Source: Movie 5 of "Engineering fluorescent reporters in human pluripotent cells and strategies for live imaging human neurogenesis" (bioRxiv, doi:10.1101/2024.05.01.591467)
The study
The authors use piggyBac transposon insertion to make human pluripotent stem cell lines carrying fluorescent reporters, differentiate them into spinal cord or cortical neural rosettes, and film cell behaviour. In a rosette, neuroepithelial cells are arranged around a centre; the centre is the apical side and the periphery is basal.

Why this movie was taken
It is part of the description of actin in cortical rosettes, here at the level of individual cells. The cells come from the human iPSC line ChiPS4 expressing F-Tractin-mKate2, which binds filamentous actin; no drug or mutation is described. Rosettes were filmed at about day 28-30 of differentiation by confocal microscopy (stacks of 18 planes 0.8 µm apart, about every 5 min). The file is a single greyscale panel, a tall narrow crop, with brighter signal meaning more F-Tractin. The clock runs from 0 to 85 min. Scale bar 10 µm. Apical and basal ends are not labelled in the frames; whether this is one plane or a projection is not stated.

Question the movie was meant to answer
How do the shape and position of a cell in the rosette, and the distribution of F-Tractin within it, behave over time?

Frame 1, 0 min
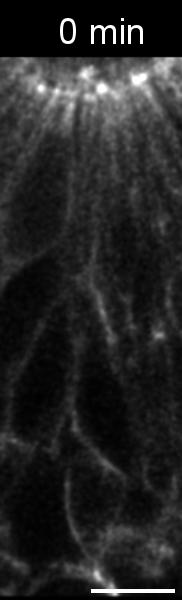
Cortical neuroepithelial cells in a rosette form a pseudostratified epithelium: each is a thin, elongated cell whose apical endfoot is joined to its neighbours by adherens junctions, while the nucleus sits somewhere along its length. In neuroepithelia generally, nuclei move between basal and apical positions with the cell cycle, and cells round up to divide at the apical surface. F-actin, reported here by F-Tractin-mKate2, supports the junctional belt and the cortex under each membrane, so it reveals both cell outline and where contractile or adhesive structures concentrate. The movie asks how a cell's shape, position and actin change together over 85 min.

At the start the tissue is strongly polarised. Many slender processes converge on one end, where F-Tractin is concentrated in bright foci; this is almost certainly the apical surface, the foci probably being junctional actin seen in section. Farther basally, the cells widen into dark, spindle-shaped bodies about 6–10 µm across, outlined by thin cortical actin. Their dark interiors probably hold the nuclei, which contain little F-actin, and their staggered levels fit pseudostratified packing. Actin is also enriched at a few basal contacts, perhaps where processes meet. No cell is clearly rounded at the apical surface, so none shows obvious mitosis in this view.

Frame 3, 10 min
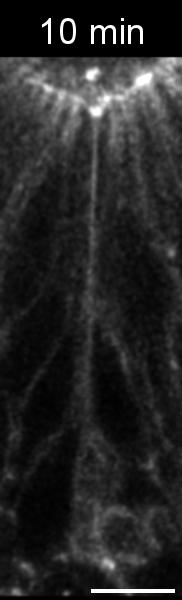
One cell now appears to be pulling on its apical attachment. Between 5 and 10 min, the apical surface, until then a smooth curve, dents about 2 µm basally into a V with an intense F-Tractin focus at its tip. From that focus a thin, straight process runs basally to a widened cell body. The localised dent and straight process suggest tension along the cell, with the endfoot still attached to its neighbours, whose surface is drawn in with it. Actomyosin contraction is a likely source, although F-Tractin reports actin, not myosin or force.

The focus could be a compacted endfoot and its junctional ring, but two foci were close together at 5 min, so its origin is uncertain. Part of the process may simply have come into focus; this alone would not easily explain the dent. In other neuroepithelia, newborn neurons lose their apical attachment by abscission or retraction. This may be an early step, but no detachment has occurred yet.

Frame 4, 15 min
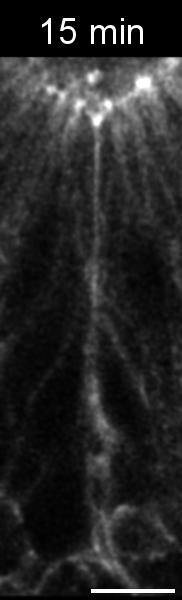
The cell keeps its apical attachment under apparent tension, and the dent becomes a sharper, cup-shaped pit. The F-Tractin focus at its tip has moved roughly another 0.5–1 µm basally, beyond the slight shift shared by nearby foci, and has tapered into a wedge drawn out toward the straight process. Two foci now flank it about 3 µm apart, joined to the tip by actin-rich arms. The shoulders are probably junctions with or between neighbouring endfeet, and the arms apical cortex stretched as the endfoot sinks. Apical constriction could add to this. The tip remains connected, so the cell has not detached.

Farther basally, F-Tractin is stronger along a thicker, kinked stretch of the process, and the broad body seen at 10 min is no longer distinct. This could mean contraction or reshaping of the cell, but the basal outlines have changed so much that a focus shift or an overlapping neighbour is equally plausible; continuity between process and that body is therefore less certain than I implied.

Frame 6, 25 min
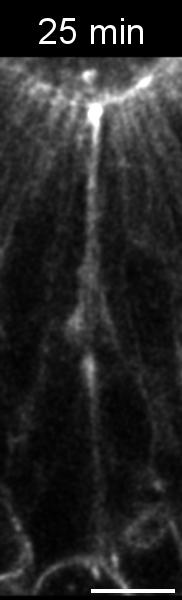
The cell has not left the apical surface, but its endfoot is gathering F-actin and constricting, and the pit has nearly closed. At 20 min the F-Tractin wedge enlarges and one flanking junction merges with it. By 25 min it is a larger, intense knob almost flush with a smooth surface. This fits junctions and apical cortex compacting into a narrowed endfoot. Such compaction could simply hold the attachment, but it is also what a cell preparing to delaminate would do: in the chick neural tube, prospective neurons shrink their apical surface before they let go (PMC5945229), and constricting actomyosin concentrates at the site where the endfoot will be cut (PMC5653239). Early detachment therefore remains possible, though nothing has yet separated.

Deeper, at 20 min two F-Tractin caps bracket a dark compartment about 3 µm wide. Over the next 5 min both shift about 3 µm apically, while the process above thickens and the basal cap tapers into a thin tail. A cell body, perhaps with its nucleus, may be moving apically, as happens in G2 in other neuroepithelia, where actomyosin behind the nucleus can help push it. The compartment is small for a nucleus, and the plane may clip it or mix in neighbours, so directed migration remains provisional.

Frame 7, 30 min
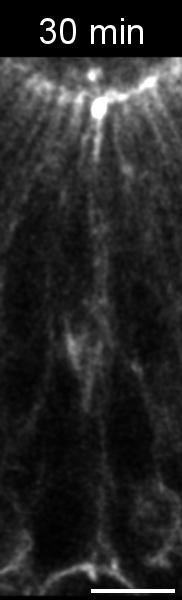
The cell still holds its apical attachment, and F-actin is now more sharply partitioned within it. The endfoot knob rounds up to about 2 by 2.5 µm and stays joined to the apical surface, where neighbouring junctions have brightened into beads. The tapered neck below it has largely gone. Relative to the neighbouring junctions, the knob has shifted at most about 0.5 µm apically, so renewed basal pulling is not evident. Continued compaction of the endfoot cortex and junctional ring remains the likeliest reading.

The process is bright only for about 6 µm below the knob, then fades into a fainter strand. Actin may have been lost there, or the process may have bent out of the plane.

Deeper, the two caps give way to oblique F-Tractin streaks lying about 3 µm more basally, with no clear dark compartment between them. This weakens my suggestion of directed apical nuclear movement: the earlier shift did not persist, and cortical remodelling or overlapping neighbours could explain both changes.

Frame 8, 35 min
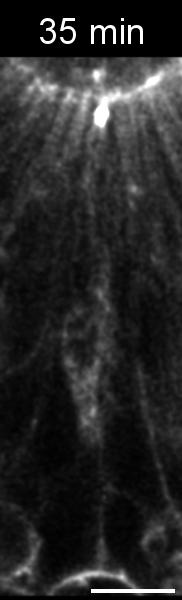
The endfoot is being drawn basally again while still anchored. Its F-Tractin knob has sunk about 0.7–1 µm from the apical line while neighbouring junctions barely moved, and a short actin-rich neck now links it to them. Renewed tension along the cell is likely, so the compaction at 25–30 min looks more like a pause than an end to pulling. Yet the bright strand below the knob has shrunk to a stub about 1 µm long: its F-actin may have been lost or drawn into the knob, or the process may have left the plane. The neck shows no break, so the cell has not detached.

Deeper, an F-Tractin outline now encloses a dark space about 3–4 µm wide, probably a nucleus. Actin is densest in a wedge on its basal side, which tapers into a thin process toward the basal end. That could be actomyosin behind a nucleus, but one frame shows no apical movement, and continuity with the knob is unproven.

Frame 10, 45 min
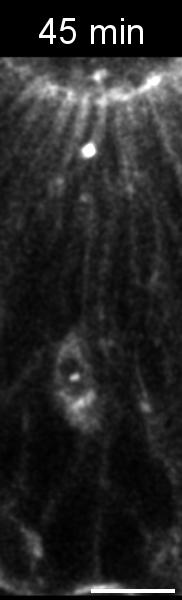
The cell now withdraws its apical endfoot. The F-Tractin knob leaves the apical surface, moving about 2.5 µm basally by 40 min and another 1.5–2 µm by 45 min, while the surface stays put. The knob rounds to about 1.7 µm and at 40 min has not obviously lost F-actin. The order, compaction of actin in the endfoot, a narrow neck, then withdrawal, resembles apical abscission in chick spinal cord, where constricting actomyosin concentrates at the cut site before the process retracts (PMC5653239). A faint strand still reaches the surface; it could be a trailing tether or a neighbour's process, so complete scission is unproven. The junctional line keeps a dim stretch, roughly 0.6 µm wide, near the old attachment, no dimmer than stretches seen before release, so no breach of the epithelium is evident.

Deeper, at 40 min a thin F-Tractin outline closes around an oval dark space; outlined, it measures about 4 by 8 µm and probably encloses the nucleus. Dense actin sits immediately basal to it. By 45 min the outline is thicker, the dark space smaller and the basal actin a crosswise band; the probable nucleus has shifted 2–3 µm basally since 35 min, opposing G2 apical migration. Basal actin need not mean an apical push, since in zebrafish retina it persists there through interphase (PMC2791877). A small focus within the dark space at 45 min could be nuclear actin, an envelope fold or overlying cortex. A thin process extending apically from this body roughly aligns with the knob.

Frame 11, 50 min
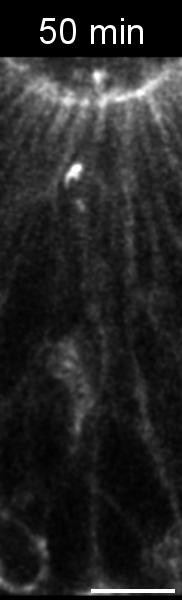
The cell continues to withdraw its former endfoot. The F-Tractin knob moves another 2.5 µm or so basally, about 0.5 µm/min, and now lies roughly 8 µm below an apical junctional line that stays in place. It also shifts sideways, away from the faint strand that seemed to link it to the surface. That strand now fades out above the knob, so it was probably a neighbour's process or a tether that has let go, which strengthens the case for detachment. A very thin membrane link could still be missed. The line's dim stretch near the old attachment persists but has not widened.

The knob begins to lose F-actin and stretches into a hooked shape with two basal prongs, probably actin-rich cortex remodelling as it is pulled down the process. Its sideways shift brings it into line with the deeper cell body, as expected if it is retracting along that cell's own process. A small focus ahead of it brightens, perhaps actin in the same process.

The deeper cell body loses its clear nuclear space and becomes a comma-shaped actin patch with a basal tail, through reshaping or a focus change. Near the basal edge, a neighbouring broad cell, whose curved cortex was already partly in view, is now outlined by a smoother ring.

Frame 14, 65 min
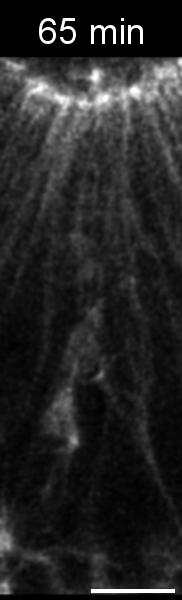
The withdrawn endfoot keeps retracting, but in steps, and loses its F-actin as it goes. The F-Tractin knob barely moves by 55 min, then travels about 5 µm basally by 60 min, smaller and flanked by diffuse actin. By 65 min only faint patches remain along its path. Its signal has fallen at each time point since 45 min, so its actin is probably disassembling or spreading into the process; a gradual tilt out of the plane could add to the loss. In chick spinal cord, actin is likewise lost from the tip of the withdrawing process after abscission (PMC5653239). The apical junctional line stays continuous and beaded, with no visible gap or renewed dent, which fits completed detachment.

At 55 min an actin-lined process extends apically from the deeper cell body almost to the knob, the best support yet that both belong to one cell. The body becomes a long, tapered spindle by 60 min, then separates into a pale apical wedge and a denser basal patch with a bright tip and thin tail. A dark, probably nuclear space lies beside them, capped apically by a small actin cup, but it may belong to a neighbour. The cup lies too far basally to be confidently called the knob.

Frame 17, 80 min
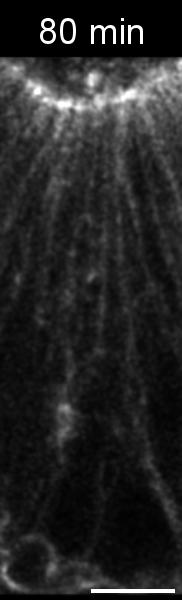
The apical surface has resealed or stayed sealed, with no new dent along its continuous junctional line, while the presumed detached cell's deeper body keeps reshaping without clearly travelling. Its dense F-Tractin patch narrows into a spindle about 8–9 µm long by 75 min, then shortens to a brighter, roughly 5–6 µm patch by 80 min, its centre moving by no more than about 1 µm. Thin strands still extend apically and basally. Cortical contraction could cause this compaction, but the plane may simply graze the cell surface differently.

The paler apical wedge shrinks by 70 min and is gone by 75 min. At 70 min the dark space has a smooth apical edge running obliquely toward an adjacent process, so the earlier actin cup more likely belonged to a neighbour. Small foci appear about 20 µm below the apical surface, but none can be traced to the knob.

At the basal edge, a cell about 6 µm across shows a nearly complete cortical ring, perhaps a neuron or a process-bearing cell in cross-section; nothing indicates division.

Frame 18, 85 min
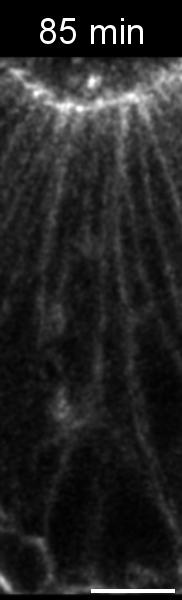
The epithelium ends the movie with its apical surface intact, while the presumed detached cell still shows no clear net movement. The junctional line remains a continuous string of F-Tractin beads, with no dent or gap where the endfoot left. Apical abscission and withdrawal of the whole endfoot both remain possible. In chick spinal cord abscission sheds only the apical tip and ciliary membrane, while actin gathered at the cut site is afterwards lost from the withdrawing process (PMC5653239), so an actin-rich knob that travelled basally and faded fits abscission well. A shed membrane fragment carrying little F-actin would not show here. The small actin focus in the lumen is not such a fragment, because it has been there since the first frame.

The deeper F-Tractin patch shortens to about 4–5 µm and shifts about 1 µm apically, no more than its earlier fluctuations. From its basal side a thin, curved process becomes clearer, running toward the basal ringed cell and bordering a wide dark space, probably a cell body. Because neighbouring processes sharpen too, a slight focus change is likely. Whether the cell becomes a neuron cannot be judged from F-actin alone.

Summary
Cortical neuroepithelial cells are anchored at the rosette's apical surface by actin-rich junctions and send thin processes basally past staggered cell bodies. One cell appears to delaminate from this surface. Between 5 and 15 min its attachment is drawn basally, denting the apical surface, which suggests tension along the cell. At 20–30 min the pit closes and F-actin gathers into a constricted endfoot knob with a bright process below. The knob sinks on a short neck by 35 min, leaves the surface by 40 min and lies about 8 µm below it at 50 min. It pauses, moves another 5 µm by 60 min, loses F-actin progressively after 45 min and is no longer distinct by 65 min. Meanwhile the apical junctional line shows no breach. A deeper body, probably of the same cell, changes from an outline around a likely nucleus at 35–40 min, with dense actin on its basal side, to a compact actin patch by 80–85 min, without sustained net movement. Actomyosin probably drives the constriction and withdrawal, but myosin and force were not imaged.

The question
Partly answered. The apical end is clear: F-Tractin concentrates in the endfoot (10–30 min), remains there as it begins to sink (35 min), and travels basally with it while fading (40–60 min), before dispersing or leaving the plane (65 min). The enrichment at the delaminating tip is thus transient, and the cell probably loses its apical position. Its body is less certain: F-Tractin is densest basal to a probable nucleus at 35–45 min, then forms a spindle and a shorter patch (75–85 min). The process nearly linking knob and body at 55 min supports one cell, but continuity is unproven. Focus changes, overlapping neighbours and the lack of a membrane or nuclear marker leave whole-cell shape, final scission and fate unresolved.

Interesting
1. The sequence resembles apical abscission in chick spinal cord, where actin builds up at the cut site and is lost from the withdrawing tip afterwards (PMC5653239). Here the tip keeps a bright actin knob for at least 20 min after leaving the surface. Human cortical cells may therefore delaminate in the same way, although abscission that leaves the cilium behind had not been reported in mouse brain as of a 2021 review (PMC7892903). Moderately confident of the resemblance; withdrawal of the whole endfoot would look similar, because F-Tractin need not mark a shed tip. Test with sparse membrane, ciliary, ZO-1 and N-cadherin labels, then follow the cell with a neuronal reporter.

2. Denting precedes release by about 30 min, with compaction between, and retraction pauses at 50–55 min. Tension may build against junctions until they yield, with contraction coming in pulses. The sequence is fairly clear, the mechanism speculative. Test with a myosin reporter, faster imaging, laser cuts of the process and acute ROCK or myosin inhibition.

3. The endfoot leaves no visible breach: at 45–50 min the junctional line has only a submicron dim stretch near the old attachment, no dimmer than others seen before release. Narrowing the endfoot first may let neighbours close up beneath or around it; in chick, cells that lose junctions without first shrinking their apical surface leave breaches in the ventricular wall (PMC5945229). Moderately confident for gaps above about 1 µm at 5 min intervals. Test with face-on junction imaging, mosaic labelling and a luminal tracer.

